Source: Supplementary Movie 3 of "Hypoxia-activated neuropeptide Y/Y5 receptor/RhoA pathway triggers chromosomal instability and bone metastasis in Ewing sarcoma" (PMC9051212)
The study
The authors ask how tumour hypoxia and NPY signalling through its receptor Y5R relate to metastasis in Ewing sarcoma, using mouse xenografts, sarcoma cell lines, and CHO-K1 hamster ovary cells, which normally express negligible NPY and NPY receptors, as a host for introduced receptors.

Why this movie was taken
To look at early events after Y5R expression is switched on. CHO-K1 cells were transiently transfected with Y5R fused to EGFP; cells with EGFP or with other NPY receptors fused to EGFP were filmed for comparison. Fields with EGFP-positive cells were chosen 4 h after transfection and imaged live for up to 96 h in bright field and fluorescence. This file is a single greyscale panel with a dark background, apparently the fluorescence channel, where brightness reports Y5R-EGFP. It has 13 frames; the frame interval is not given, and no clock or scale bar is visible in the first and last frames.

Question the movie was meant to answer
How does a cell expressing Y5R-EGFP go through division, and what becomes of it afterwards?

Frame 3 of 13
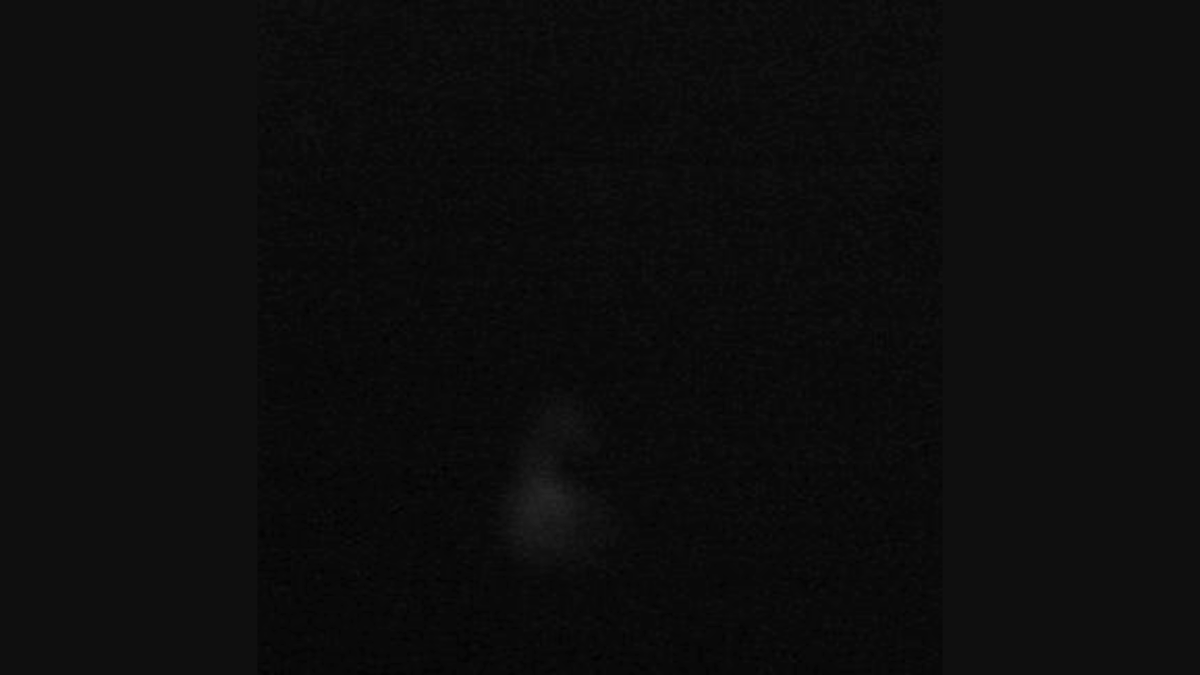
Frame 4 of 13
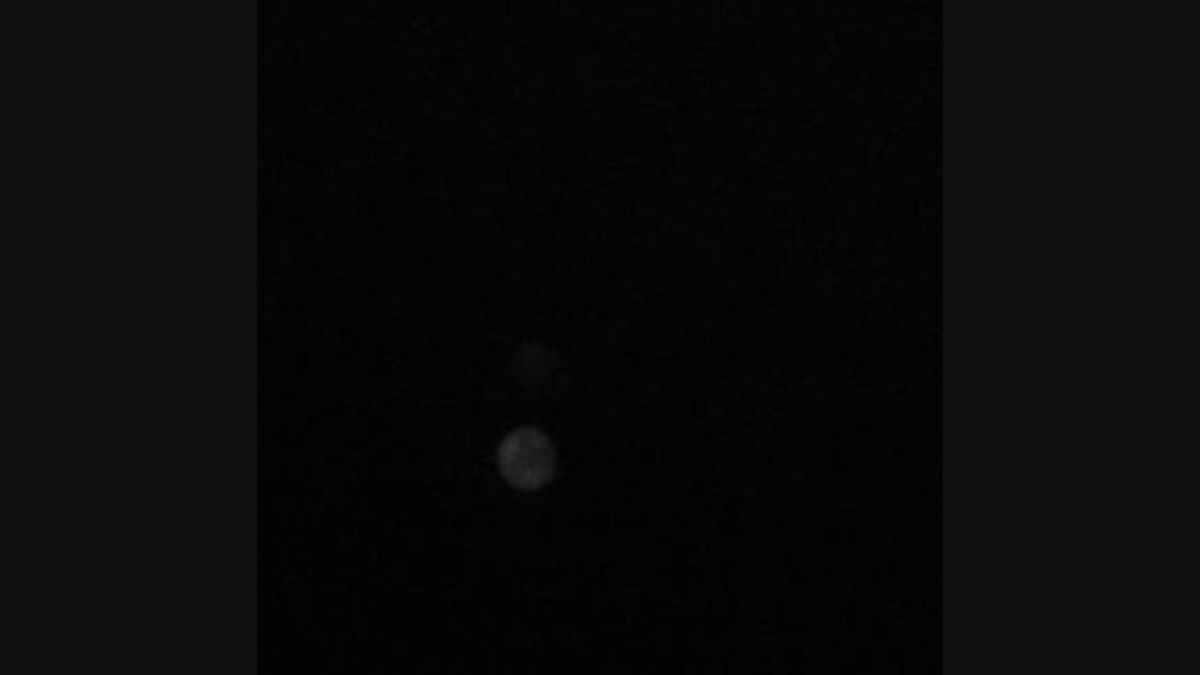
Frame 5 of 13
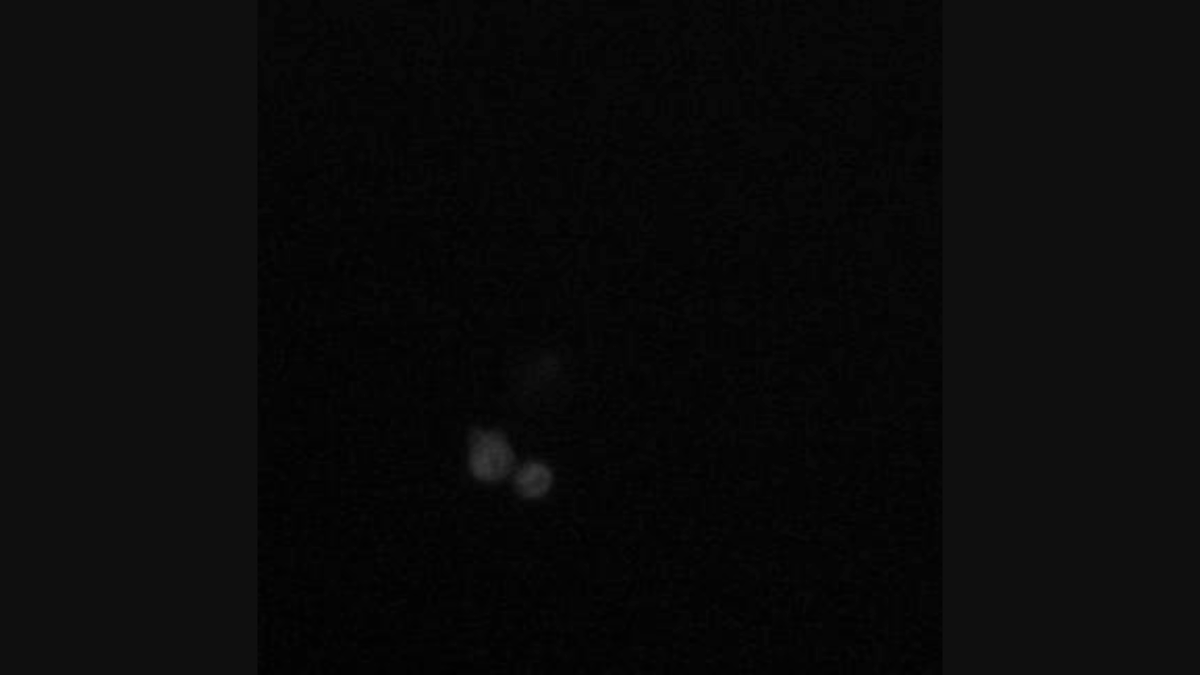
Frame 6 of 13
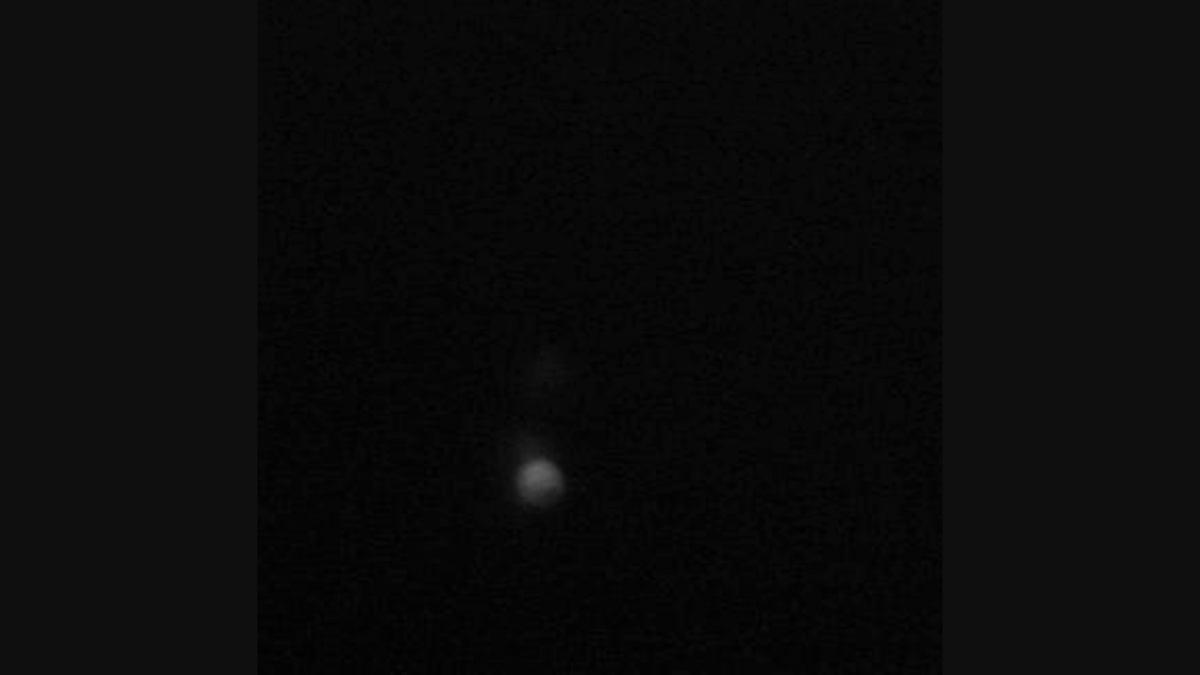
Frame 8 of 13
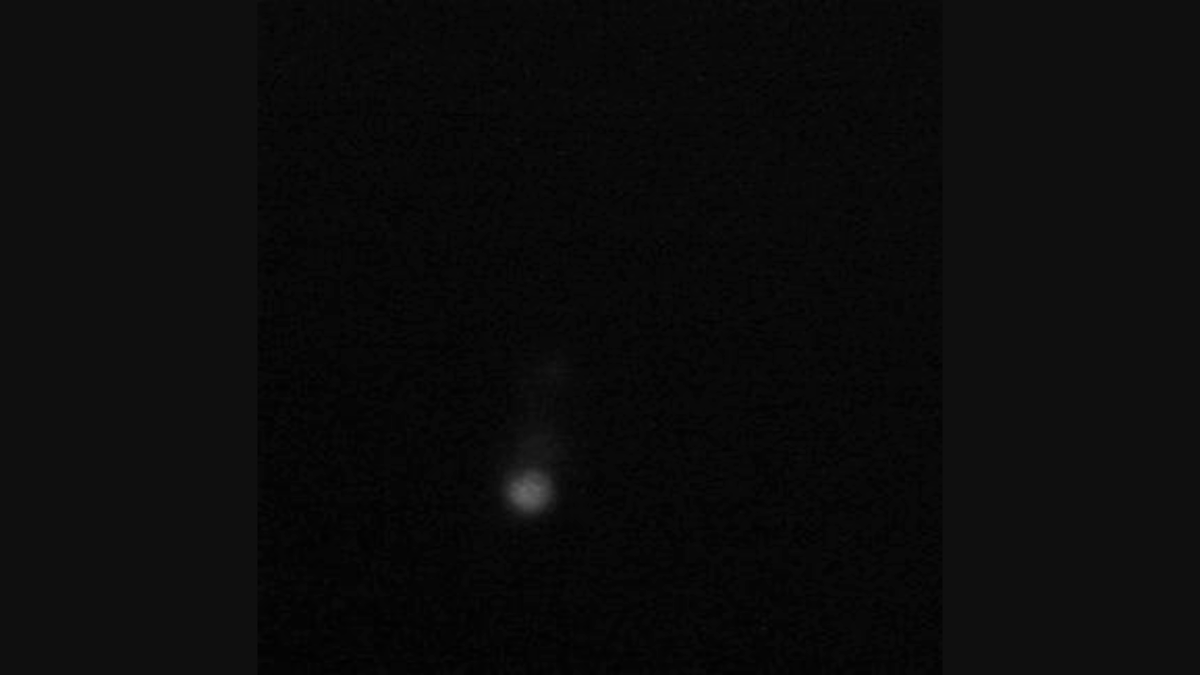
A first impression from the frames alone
Two cleaved bodies become one bright sphere plus haze: furrow regression or one daughter spreading out of view. Seen: two rounded bodies with a closed furrow in frame 5 are replaced in frame 6 by one brighter sphere with a dim haze beside it. Known: a furrow can regress after full ingression if the intercellular bridge is not stabilised by anillin, septins and the midbody, which leaves one binucleate cell. The authors read this film as cytokinesis failure, and this is the step that supports them. Inference: the sphere is clearly narrower than the mitotic cell of frame 4, so it cannot hold both daughters' volume unless much of it lies in the haze. Daughters lying one over the other, or a larger daughter that has flattened, fit about as well. The event is either direct evidence of late regression under Y5R or a projection effect that mimics it, so it decides how the film is read.

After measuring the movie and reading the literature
"Fused" daughter cells may just spread unevenly
In the one division filmed, the step the paper labels as two new cells fusing looks somewhat more like one daughter flattening while its sister stays round, but the round body is brighter than one daughter should be, so fusion or overlap is not excluded.

The tests that would decide this case, a nuclear stain, a membrane marker or a z-stack, are absent, and the brightness test went against the reading I favour. Everything below concerns one division.

When an adherent cell divides it rounds up, pinches in two, and the daughters flatten. If the pinch reopens, one cell with two nuclei results. The paper says Y5R expression can lead to this, and offers this movie as an example.

The observation is real. A round cell (52 px) becomes two touching bodies (42 and 33 px), then one brighter sphere (36 px) beside a dim haze. The sphere lasts four frames.

What speaks for a daughter spreading: the sphere sits within about 1 px of the smaller daughter's drift-corrected position and is near its size, while both daughters in one sphere would need about 48 px. Blur weakens this argument. The haze grows steadily. In frames 11-13 two bodies are resolved, with a dip between them (0.31-0.53 of the weaker peak) comparable to the separate daughters of the Y1R control (0.37-0.41). The paper's 2h phase image, labelled 'Fusion of 2 attached cells', shows a round cell smaller than the mitotic cell and a flat dark cell at its upper left that was absent at 1.5h. Its 'Polyploid cell' panel has two green bodies.

What speaks against: measured on the side away from the haze, the sphere holds 98-110k units, against 41k for the small daughter and 110k for both. The neighbouring cell stays steady, so a gain change is unlikely. This fits fusion, or one daughter lying over the other. The same measure rises 1.6-fold between frames 4 and 5, when nothing fused, so it is not decisive, but a 2.4-2.7-fold excess is larger than that. The round body in phase is also somewhat wider than the small daughter. The dim neighbour merges with the haze and could form part of the upper final body.

I therefore put out-of-step spreading at 50%, overlap of separate daughters at 23% and true regression at 22%. Two cells surviving is more likely than one, but not shown.

The control film, one division, has no single-sphere stage. The second Y5R film has a doublet that becomes nearly one outline and then two again, but only nine distinct images cover that stretch.

The event is printed and labelled in Fig. 5e. Only the doubt is added here, and mistaking neighbours for a binucleate cell is a known pitfall. The fixed-cell counts and RhoA data are untouched. Whether Y5R causes anything in this film is untested.

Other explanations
1. Furrow or bridge regression, one binucleate cell partly round and partly spread (authors' reading): about 22%. For: sphere flux equals the daughters' sum; fixed cells show more multinucleation with Y5R (Fig. 6d). Against: small sphere on one daughter's spot; haze must be extra signal; two bodies in frames 11-13; new flat cell in the 2h phase image. A fused cell plus the brightened neighbour could also give two final bodies; not excluded.
2. Overlap or end-on pair, daughters still separate: about 23%. For: small footprint with both daughters' light; two bodies later. Against: does not alone explain the haze, nor the new flat phase cell. A round small daughter over the edge of the flattened large one would be a mixture with the best explanation.
3. Sphere is the larger daughter, moved about 50 px, with the smaller one flattened: about 3%. For: flux and phase width fit it better. Against: needs a swap of place, and flux still exceeds it 1.5 times.
4. Focus, codec or display artefact: about 2%. Sharpness and background vary, but phase also shows one round body.

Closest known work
Nearest: PMC9051212 (opened; source), same event, read as fusion. Left as new: only an unproven alternative reading of one division.
PMC11755469 (opened): two neighbouring mononucleate adherent cells can be mistaken for one binucleate cell; same kind of pitfall, fixed DAPI-stained cells rather than live daughters.
PMC4910772 (opened): confocal z-stacks every 5 min with chromosome and centromere markers show real binucleation; other cause, adequate markers.
PMC5702049 (opened): sisters take different positions after division in gut organoids; other tissue.
PMC5355243, PMC7928066 (not opened; abstracts): asbestos-induced binucleation; Y5R and RhoA in neuroblastoma motility.

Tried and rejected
Calling re-spreading likely (first draft, 70%): lowered to 50% after the half-disc flux test. Flux as proof of fusion: rejected, because it jumps 1.6-fold between frames 4 and 5 without fusion. Diameter as proof of one daughter: rejected, since blur makes a 48-px sphere read 38 px. Matching Fig. 5e '2h' to one movie frame: frames 6 and 7 both fit, so 30 min per frame is approximate, and the film does not plainly reach 10h. Movie 2 as a clear fusion or rotation: its frames 230-332 hold only 9 distinct images, and crude outline areas vary without trend, so it decides nothing. Movie 1 frame 3 valley (0.94) is unreliable because that frame is saturated (2082 px). Searches found no paper on out-of-step re-spreading taken for cytokinesis failure.

